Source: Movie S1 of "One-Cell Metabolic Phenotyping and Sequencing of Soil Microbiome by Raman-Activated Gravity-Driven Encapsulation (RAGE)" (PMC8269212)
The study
The authors extract microbes from grassland soil by density gradient centrifugation, read the Raman spectrum of individual cells in water inside a microfluidic chip, and sort chosen cells one per tube for genome sequencing. Cells are chosen for deuterium uptake from heavy water or for carotenoids.

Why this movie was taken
It illustrates the sorting procedure on a soil sample. The view is through a light microscope, with no fluorescent marker described. The quartz chip has a microchannel (30 µm wide, 10 µm deep for soil cells) leading to an open well of mineral oil. A 532 nm laser is used for Raman spectra and a 1064 nm laser as optical tweezers; the height of the sample holder controls the liquid. A 50x objective serves for Raman and tweezers, a 10x one for watching droplets, so magnification may change. Printed captions name the steps. The yellow lines and white circle are overlays not explained in the paper. The species, the sorting criterion used here, the frame interval and the scale bar are not given.

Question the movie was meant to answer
How do a single soil cell and the liquid around it behave when handled in this chip?

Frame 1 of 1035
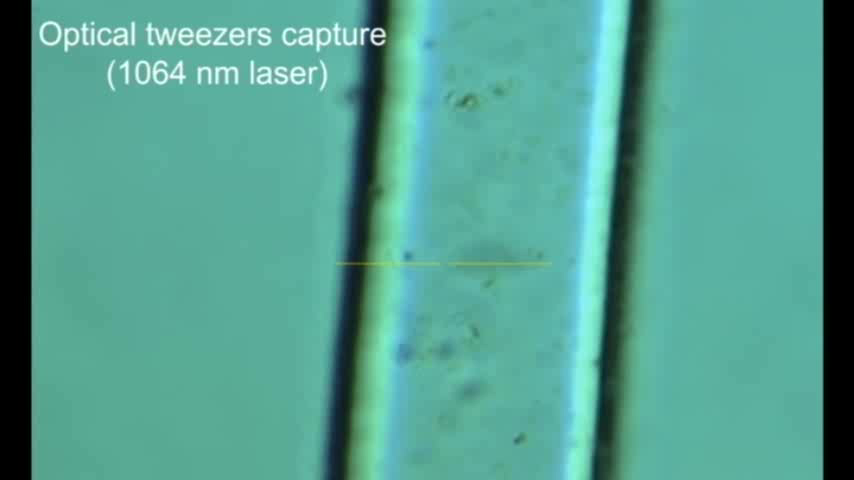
The system is a mixed community of soil microbes, separated from grassland soil and suspended in water inside a quartz microchannel. If the channel is the stated 30 µm wide, the small dark bodies between its walls are about 1 to 2 µm across, the size of typical soil bacteria. Some are compact and a few look short and rod-like. The larger irregular clump upstream or downstream of the rest may be aggregated cells or mineral and organic debris, because without a label only refraction and absorption give contrast and shape cannot tell the two apart. Several bodies are blurred, so the particles lie at different depths in the 10 µm deep channel.

At this scale, viscosity dominates: a cell drifts with the water and jiggles by Brownian motion, or swims if it has flagella. A focused 1064 nm beam can hold it because a cell refracts light slightly more than water does, and water and most cells absorb little at that wavelength. The experiment will test whether one cell can be held apart from its neighbours and packaged in its own droplet.

The caption announces capture, but no cell is recognisably trapped yet. One frame cannot show whether the cells are drifting, swimming or stuck to the quartz.

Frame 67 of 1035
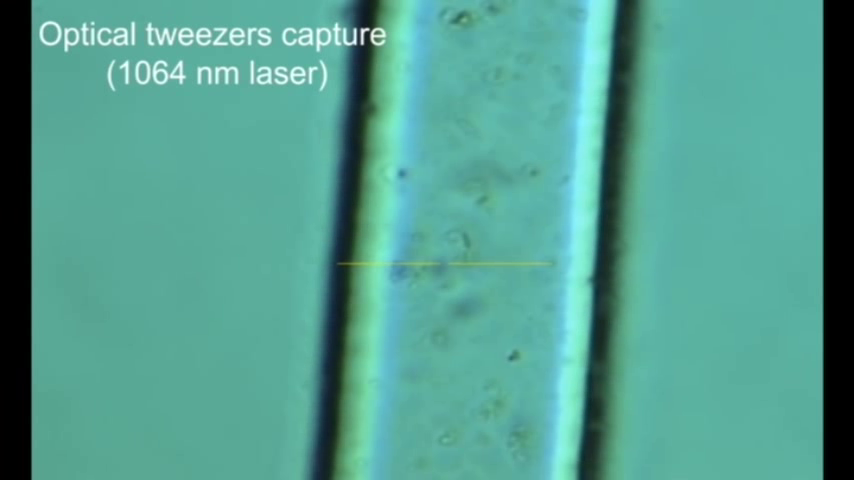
Most of these soil cells and particles are neither drifting nor swimming; they appear to be resting on or stuck to the quartz, in water with no detectable flow. Their march along the channel is the chip being moved: marks on both walls shift by the same distance, roughly 12 µm if the channel is 30 µm wide, mainly in the first half of the interval, and the bodies keep their spacing. This settles what the first frame could not. Cells probably settle and adhere through surface polymers or appendages, though simple sedimentation in still water could look similar.

One slender body near mid-channel is a possible exception. It looks rod-like, then curved, and shifts slightly against its neighbours, as a loosely attached cell pivoting by Brownian motion might; a focus change could contribute.

No cell is visibly trapped yet. A cell held by a fixed beam should stay put while the chip and its neighbours slide past, and none clearly does.

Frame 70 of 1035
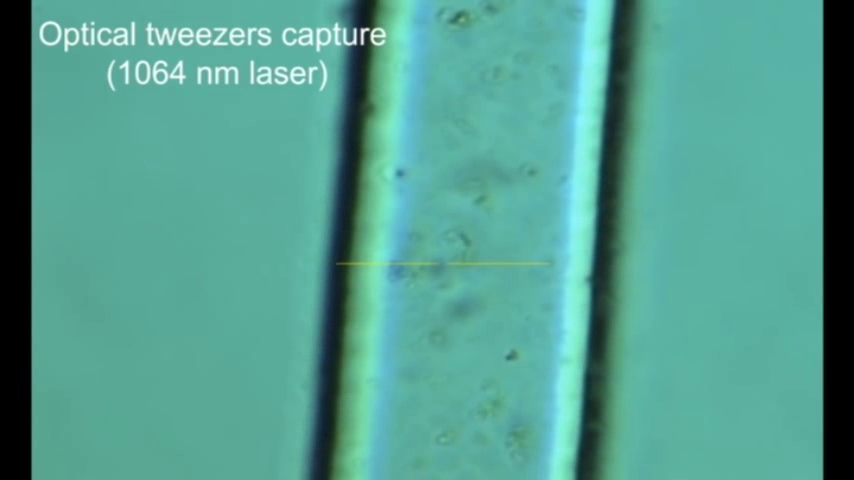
The soil cells still sit where they were, in water with no detectable flow, and none has been captured. The compact bodies keep their spacing from one another and from marks on the walls. The tiny shared sideways shift also carries the overlay line, so it is recording jitter rather than flow or chip movement.

The slender body near mid-channel is again the possible exception. It appears to tilt from nearly parallel to the channel toward a diagonal without leaving its place, while a similar short body nearby keeps its orientation. That modestly supports the earlier idea of a loosely held rod-shaped cell, probably turned by Brownian motion. Thermal jostling can reorient a micrometre-sized rod visibly within a fraction of a second, but at this resolution a slight focus change or compression could mimic the tilt. Nothing marks the turn as active swimming or as the pull of a trap.

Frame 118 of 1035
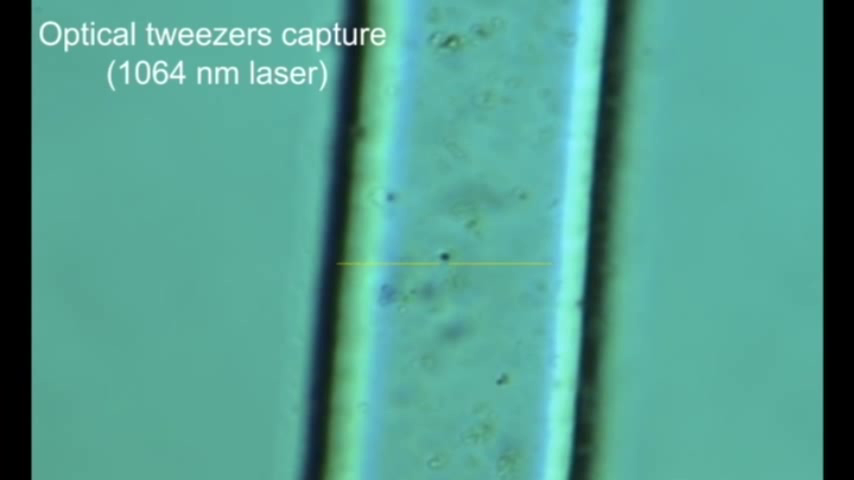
The 1064 nm trap has now probably captured one soil cell: the slender, rod-like body near mid-channel. As the chip moves again and brings this body close to the gap in the overlay line, the body swings toward the channel axis and jumps about 2 µm to the gap, while its nearest neighbours barely move. That leap toward one fixed point is the pull of the trap. Within a few frames the rod gives way to a compact dark spot, which holds its place while neighbours and wall marks slide about another 1.3 µm past it, if the channel is 30 µm wide. That is the test of trapping that no body had passed earlier.

The change of shape fits a rod turning upright. In a single stationary trap, rod-shaped bacteria such as E. coli orient along the beam, leaving only the short cross section in view [PMC6911073], because this puts more of their higher-index body in the brightest light. A different particle pulled in from another depth is unlikely, because the rod can be followed into the trap and disappears just as the spot forms.

Its easy release supports loose attachment, whereas nearby bodies stay with the chip. Trapping alone does not show that the cell is alive.

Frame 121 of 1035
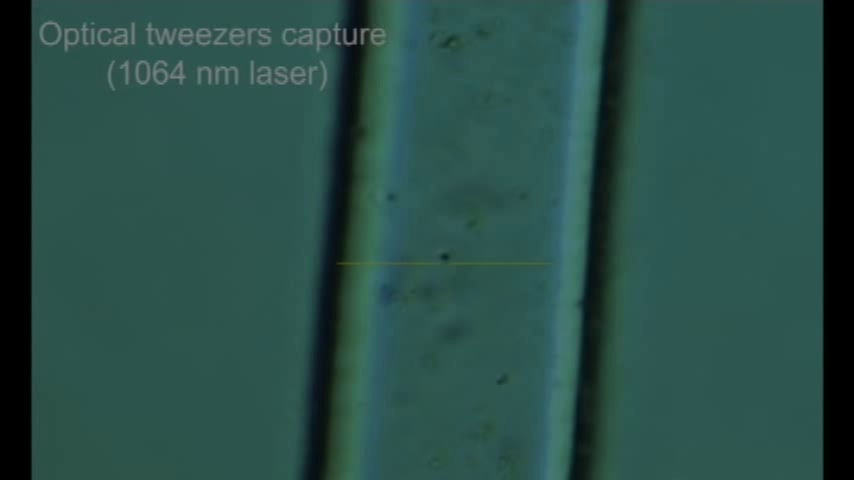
The captured soil cell did not visibly change: it stays a compact dark spot in the same place, with no tipping back into a rod. That is compatible with a cell still held end-on in the trap, but it is weak evidence. The chip has paused, so its neighbours and the wall marks are equally still, and a cell stuck to the quartz would look the same over so few frames. The case for trapping still rests on the earlier slide of the chip past this cell.

The sudden dimming says nothing about the cells or the lasers, because the printed caption darkens with the scene, as in an editing fade.

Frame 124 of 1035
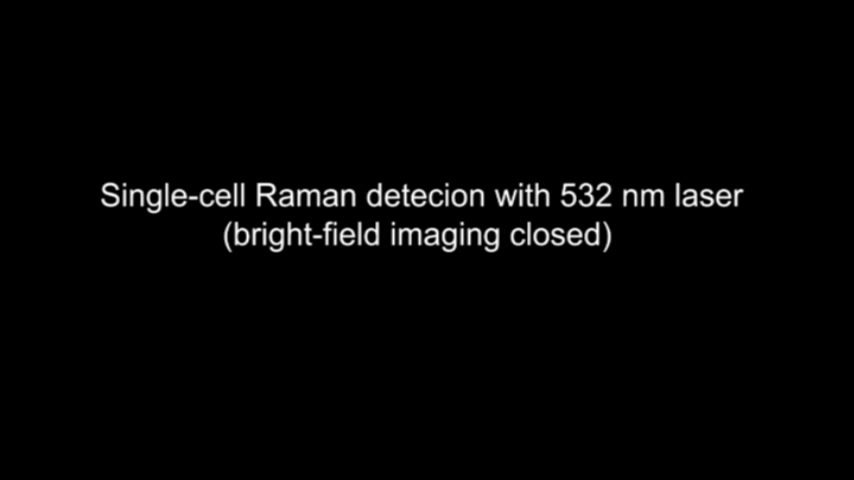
The captured soil cell cannot be seen in this interval: the movie cuts to a title card announcing its Raman reading, which supports the earlier view that the dimming was an editing fade. Whether the cell stays trapped is unknown until the channel returns.

According to the caption, the 532 nm laser now probes the cell with the lamp off, presumably because very few photons are Raman-scattered and lamp light would swamp them. The spectrum reports the vibrations of the cell's own molecules, so it could also separate a cell from mineral debris, which shape could not. In other work, metabolically active cells in heavy water build deuterium into new lipids and proteins, partly through NADPH, giving a carbon-deuterium band at about 2,040 to 2,300 cm⁻¹. Carotenoids absorb near 532 nm, so resonance makes their bands strong. No spectrum is shown, so this cell's activity and pigment remain unknown.

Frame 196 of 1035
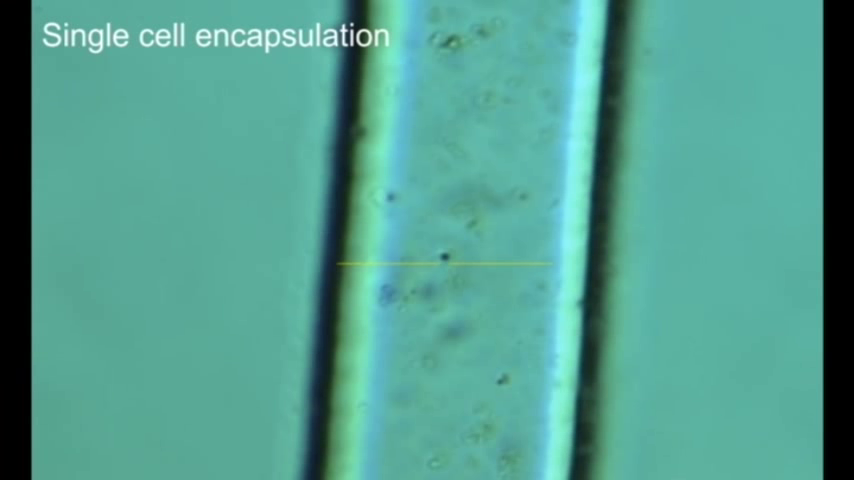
The trapped soil cell has probably come through its Raman reading still held. When the channel returns, a compact dark spot about 1 to 1.5 µm across, if the channel is 30 µm wide, again sits just beside the overlay line, where the captured cell was before the cut. It shows no obvious bursting or tilting back into a rod, which fits a cell still end-on in the 1064 nm beam. Position and shape alone cannot prove it is the same cell, and an intact outline says nothing about viability or bleached pigment.

The spot is sharp while many neighbours are blurred, so the cell lies at a different depth from them. The trap may have lifted it off the quartz, which would help to separate it from attached cells.

The caption announces encapsulation, but no oil-water boundary or droplet is in view. Other bodies still lie nearby, so the cell is not yet isolated and must be carried away from them.

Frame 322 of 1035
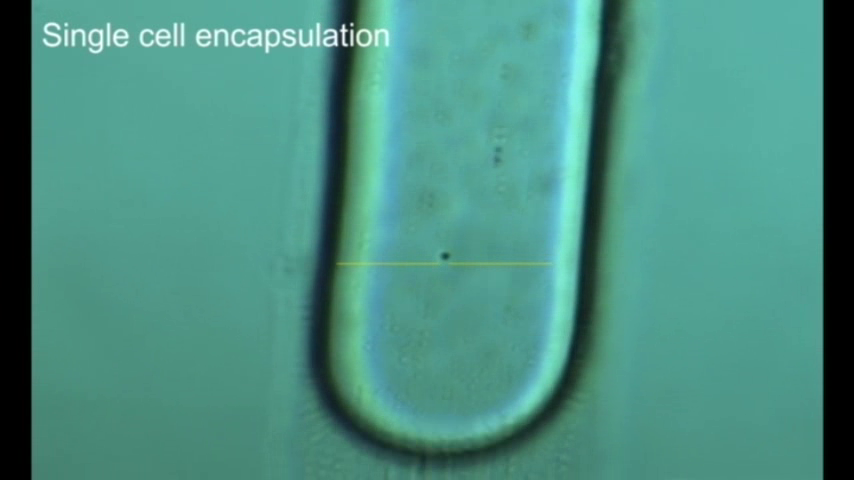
The trap is carrying one soil cell away from its community, toward the end of the channel. The compact dark spot stays beside the overlay line while the chip, after a pause, slides steadily past it by about two and a half channel widths, roughly 75 µm if the channel is 30 µm wide. Wall marks and neighbours travel together, so the cell is being pulled through still water rather than carried by flow. This much longer test makes adhesion to the quartz untenable and strongly supports trapping.

At plausible speeds of tens of micrometres per second, drag on such a cell would be well under a piconewton, within reach of typical tweezers. A dark body passes between 5 and 6 µm to one side without being pulled in, consistent with a trap reaching only a micrometre or two.

The cell now has few distinct neighbours ahead. The rounded boundary could be the etched channel end or a water-oil meniscus; no droplet has formed.

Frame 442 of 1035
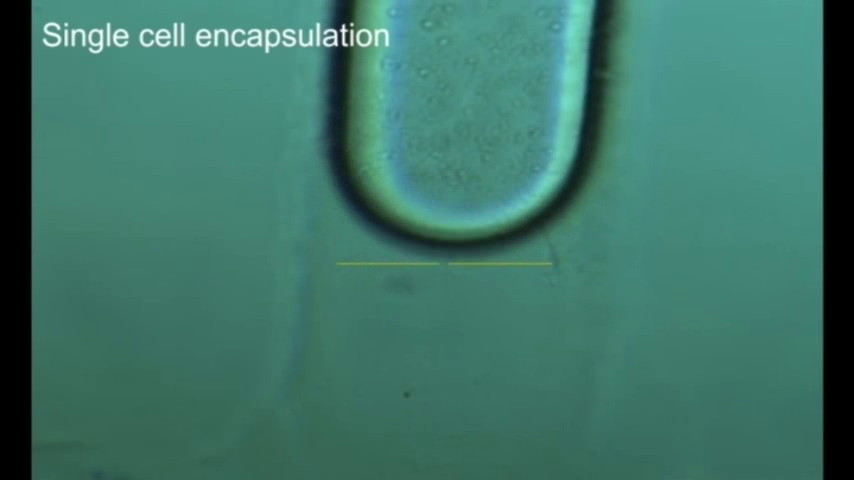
The trap releases its soil cell, and flowing water then carries the cell to the outlet, where the water front surges out and recoils. The held dot tips into a short rod, about 2 µm long, in the trap itself while the rounded boundary is still at rest. The advance begins only afterwards, so drag did not pull the cell free; the beam was probably switched off. The rod then tumbles by Brownian motion and shear.

The boundary is a water-oil meniscus: it moves while wall marks stay still. A dark neighbour stays put as the front passes it, so it is probably attached. The rod covers only about two-thirds of the front's distance, as expected in slower water near a wall.

Near frame 413 the water abruptly runs out past the outlet, and the rod leaps forward, drawn into a streak. By 415 the front is back inside the channel with the chip unmoved. That is what break-off would look like: in step emulsification a droplet swells quickly beyond the edge, its neck pinches, and oil flows back into the nozzle [PMC10055132]. A cut in the movie could hide time here, and the break itself is out of view. No rod is distinguishable in the remaining water, so the cell was probably carried out, although grains could hide it.

The front creeps forward briefly, then retreats. The small speck now in oil is not the carried cell: both were visible together, and the speck never moved.

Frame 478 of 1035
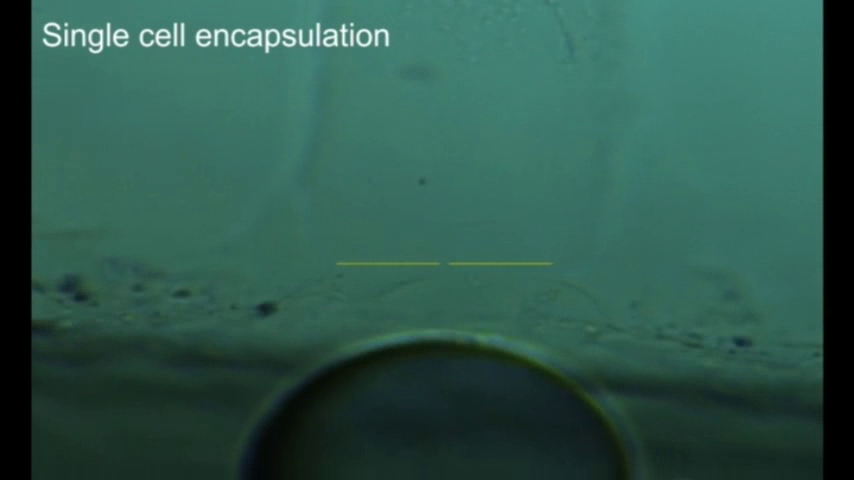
A separate body of water that probably holds the soil cell now sits in the well just outside the channel. It comes into view as the chip moves, keeping a constant distance from the debris-lined edge, so it is parked there rather than drifting. Oil fills the outlet between it and the retreating front, with no water neck visible, which fits a break at the earlier surge and recoil rather than during this retreat. The front withdraws at a nearly steady pace until it leaves view. In a related study with this method, the sample holder is raised to push out one droplet and then lowered again [PMC9723661]; lowering would draw the water back in this way.

If the channel is 30 µm wide, the droplet is about 40 µm across or a little more, tens of picolitres if roughly spherical. No cell is resolved inside its dark, out-of-focus body, so its occupancy is unproven.

The speck in the outlet stays fixed to the quartz marks even as oil follows the retreating water, so it is attached debris or a surface mark. Fine grains appear behind the front on quartz that looked smoother under water; they are probably stranded water microdroplets, though adherent cells are possible.

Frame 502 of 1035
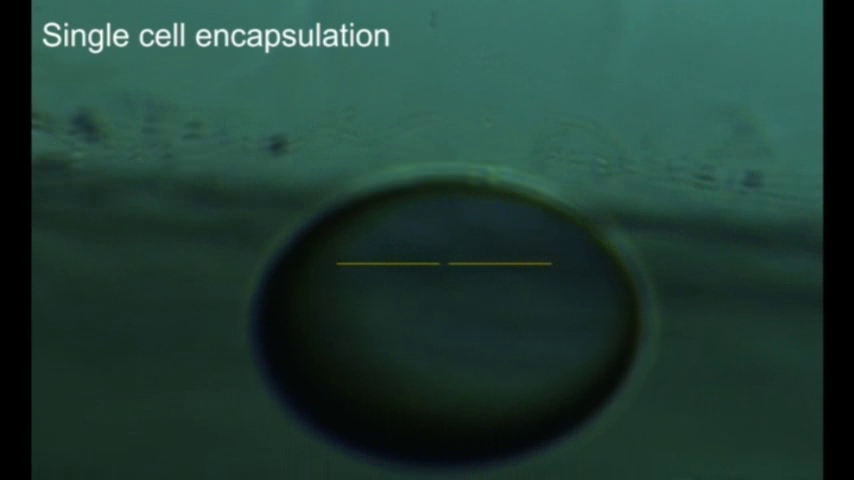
A fully detached water droplet lies in the oil well at the outlet, and it probably encloses the soil cell. As the chip brings it into view, its closed outline shows no water neck back to the channel, so separation is complete. The droplet keeps its distance from the debris at the edge throughout the move, so it rests on or clings to the chip there. Resting is expected: the oil used in this method is less dense than water, so a droplet stays at the bottom of the well [PMC9723661]. The speck in the outlet travels with them too, supporting attached debris over a free cell.

The droplet is probably round, as interfacial tension demands. Its oval is about 1.3 times wider than tall, and the rounded water front and the end-on trapped cell showed similar widening, so the movie image is stretched. If the channel is 30 µm wide, the true diameter is about 35 to 45 µm, roughly 25 to 45 pL. Refraction at the water-oil surface darkens its rim, and no cell is resolved inside. A bacterium of about one femtolitre would fill only a few hundred-thousandths of this volume, leaving any free DNA in that water as potential contamination.

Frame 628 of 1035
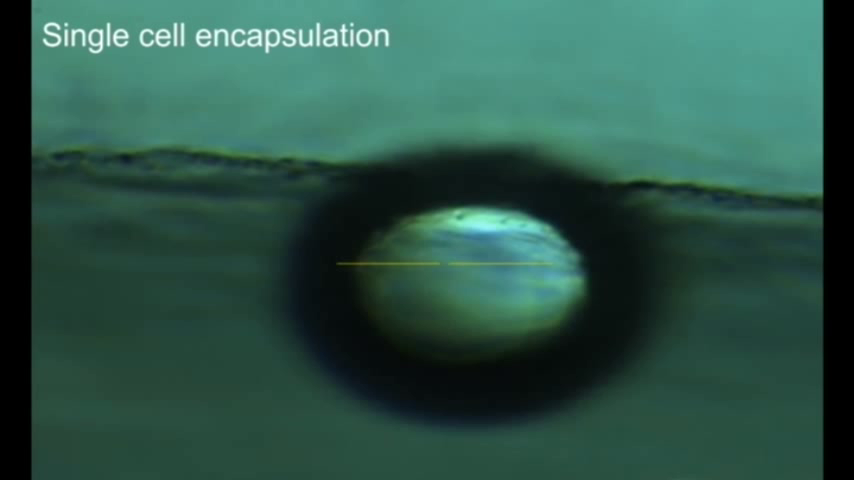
The droplet remains stable and parked at the outlet, with no sign of shrinking, spreading or merging with the channel water, so its cell, if inside, stays cut off from the community by the oil. Its closed outline keeps nearly the same size and place through most of the interval. The oil probably also limits evaporation, which could otherwise empty a droplet of tens of picolitres quickly in air.

As the focus sweeps through depth, more than a dozen small dark specks come briefly into view within the droplet's outline, in two rows joined by an arch about 14 µm across. The same pattern returns when the focus comes back, so they are fixed to a surface, perhaps debris where the droplet touches the quartz. Cells among them cannot be excluded, so the target may not be the only particle the droplet touches.

The later bright centre and thick dark rim are optical: the rough chip edge sharpens as the debris blurs, so the focus has moved to another depth. Water has a lower refractive index than mineral oil, so the droplet acts as a diverging lens and bends light away near its rim. Specks near the upper rim of the bright centre lie among streaks resembling the chip edge and are probably a refracted view of it or surface debris. Occupancy remains unproven.

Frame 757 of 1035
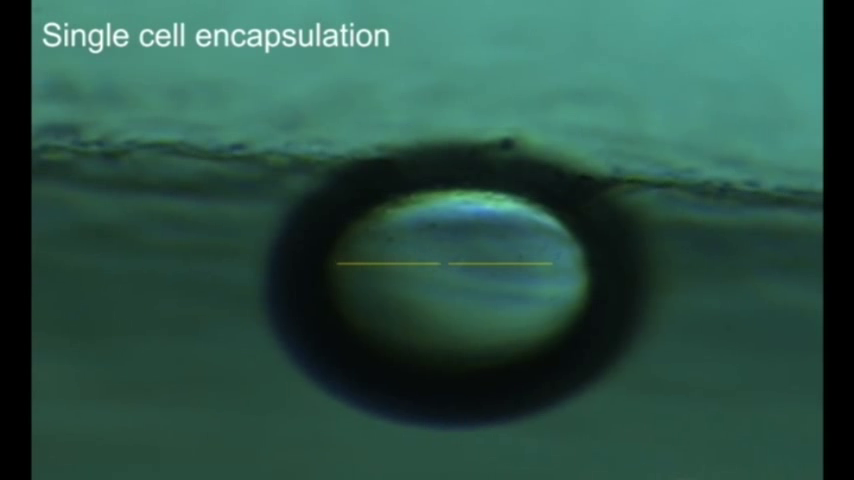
The droplet now gives the first plausible sign that a soil cell is inside. After the focus sweeps through its depth, a faint, short, diagonal body appears near its centre, about 1.5 to 2 µm long if the channel is 30 µm wide. It shifts by roughly half a micrometre to a micrometre and steepens while the droplet and its fixed specks stay put, as a small rod jostled by Brownian motion in enclosed water might. Toward the end it becomes hard to see mainly because it lies against the overlay line as the chip begins to move, so its fading is no sign that it has left. It could be the released cell, but a debris fragment or faint optical artefact remains possible, and so slight a shift is no evidence of swimming.

The droplet itself holds steady for most of the interval. With its outline sharply focused, it is a closed oval of about the earlier size, so the water-oil interface is intact. The specks that keep their places are probably debris on a surface. Occupancy is more likely than before, but single-cell purity remains unproven.

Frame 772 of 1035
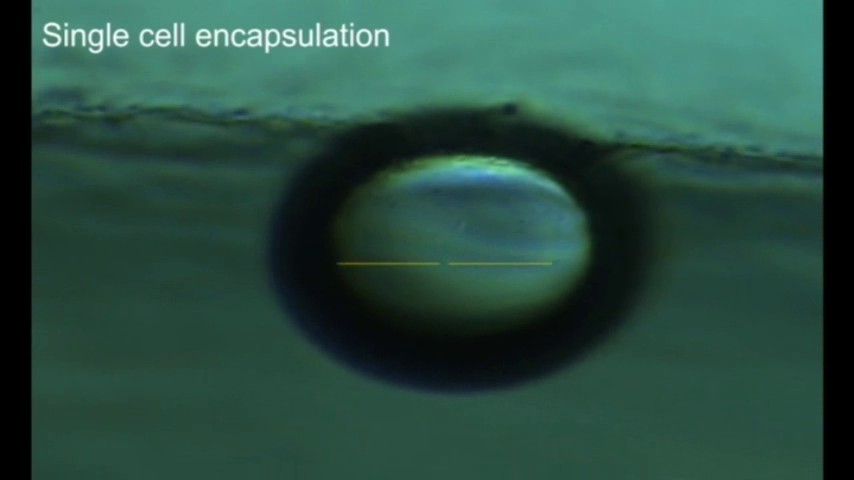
The droplet carries a probable soil cell along with it. A faint, diagonal body, about 1.5 to 2 µm long if the channel is 30 µm wide, stands clear of the overlay line near the droplet's centre and travels with the droplet as the chip moves roughly 4 µm. Droplet, edge debris and fixed specks shift together, so this is transport by the chip, not flow or swimming.

The body slides past the overlay mark instead of staying beside it, as the trapped cell did, so nothing suggests the beam holds it now. Enclosed water moves with its droplet, so a suspended cell would come along; a cell stuck to the water-oil interface or the quartz would do the same.

Its clear return strengthens the case for a real object, but debris remains possible and single-cell purity unproven.

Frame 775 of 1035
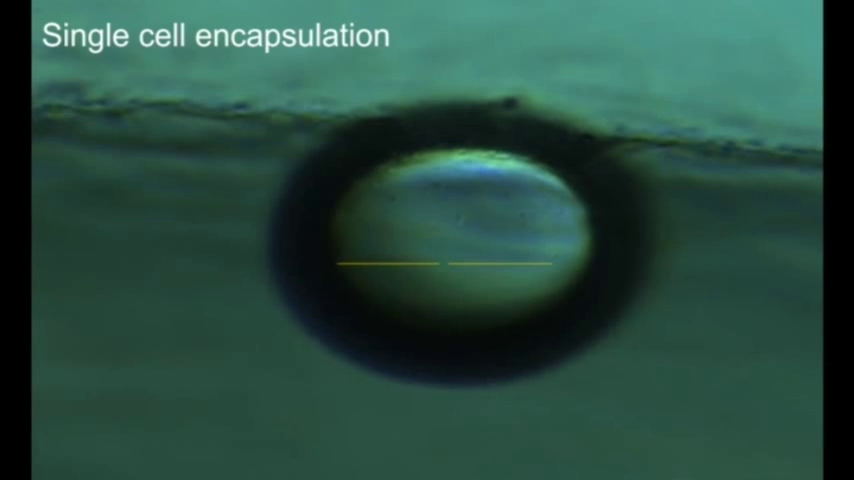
The droplet's probable cell did not visibly change. The faint diagonal body near the centre keeps its tilt and its spacing from the small fixed specks, while droplet, edge debris and body all move together away from the overlay line by about another 1 to 1.5 µm, if the channel is 30 µm wide. The chip is therefore still carrying the droplet, and the water-oil interface shows no deformation, as expected when interfacial tension far outweighs viscous drag on so small a droplet.

The body's repeated visibility makes a passing flicker less likely, but it does not show that the body is a living cell. Any movement relative to the specks is at most about 0.2 µm, within measurement error. A free bacterium might diffuse only that far in a fraction of a second, so this cannot separate a suspended cell from one stuck to the interface or from debris on the quartz.

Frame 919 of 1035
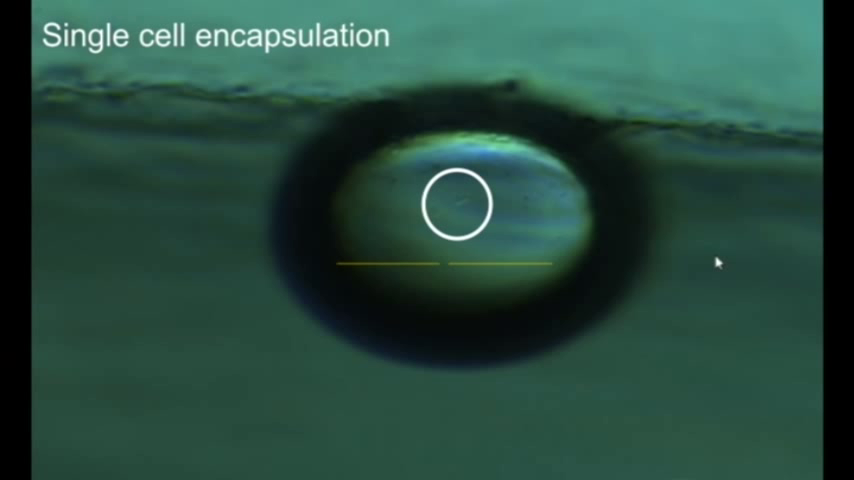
The droplet's probable cell now turns and drifts on its own, the best sign so far that it is a separate rod-shaped body rather than a fixed mark. The droplet and its edge debris first move together by about another 2.5 µm, if the channel is 30 µm wide, and then stop. Afterwards the faint body, now ringed by the authors, swings from a steep tilt through a diagonal to a much flatter one, while the droplet rim and edge debris stay put. It keeps a length of nearly 2 µm through most of the turn, close to the rod released in the channel. The turning comes after the chip has stopped, so Brownian rotation is a likely cause, although slight focus drift could exaggerate it.

Its centre does not stay in one place: it wanders sideways by almost a micrometre and partly back. Rigid attachment is therefore unlikely. If playback is near real time, this is still several times slower than free diffusion of such a cell, so it may lie close to a surface, which adds drag, or be loosely tethered. The beam is unlikely to hold it, since the trapped rod stood upright. The movement has no sustained direction that would suggest swimming, and the movie still cannot show that the cell is alive or the droplet's only occupant.

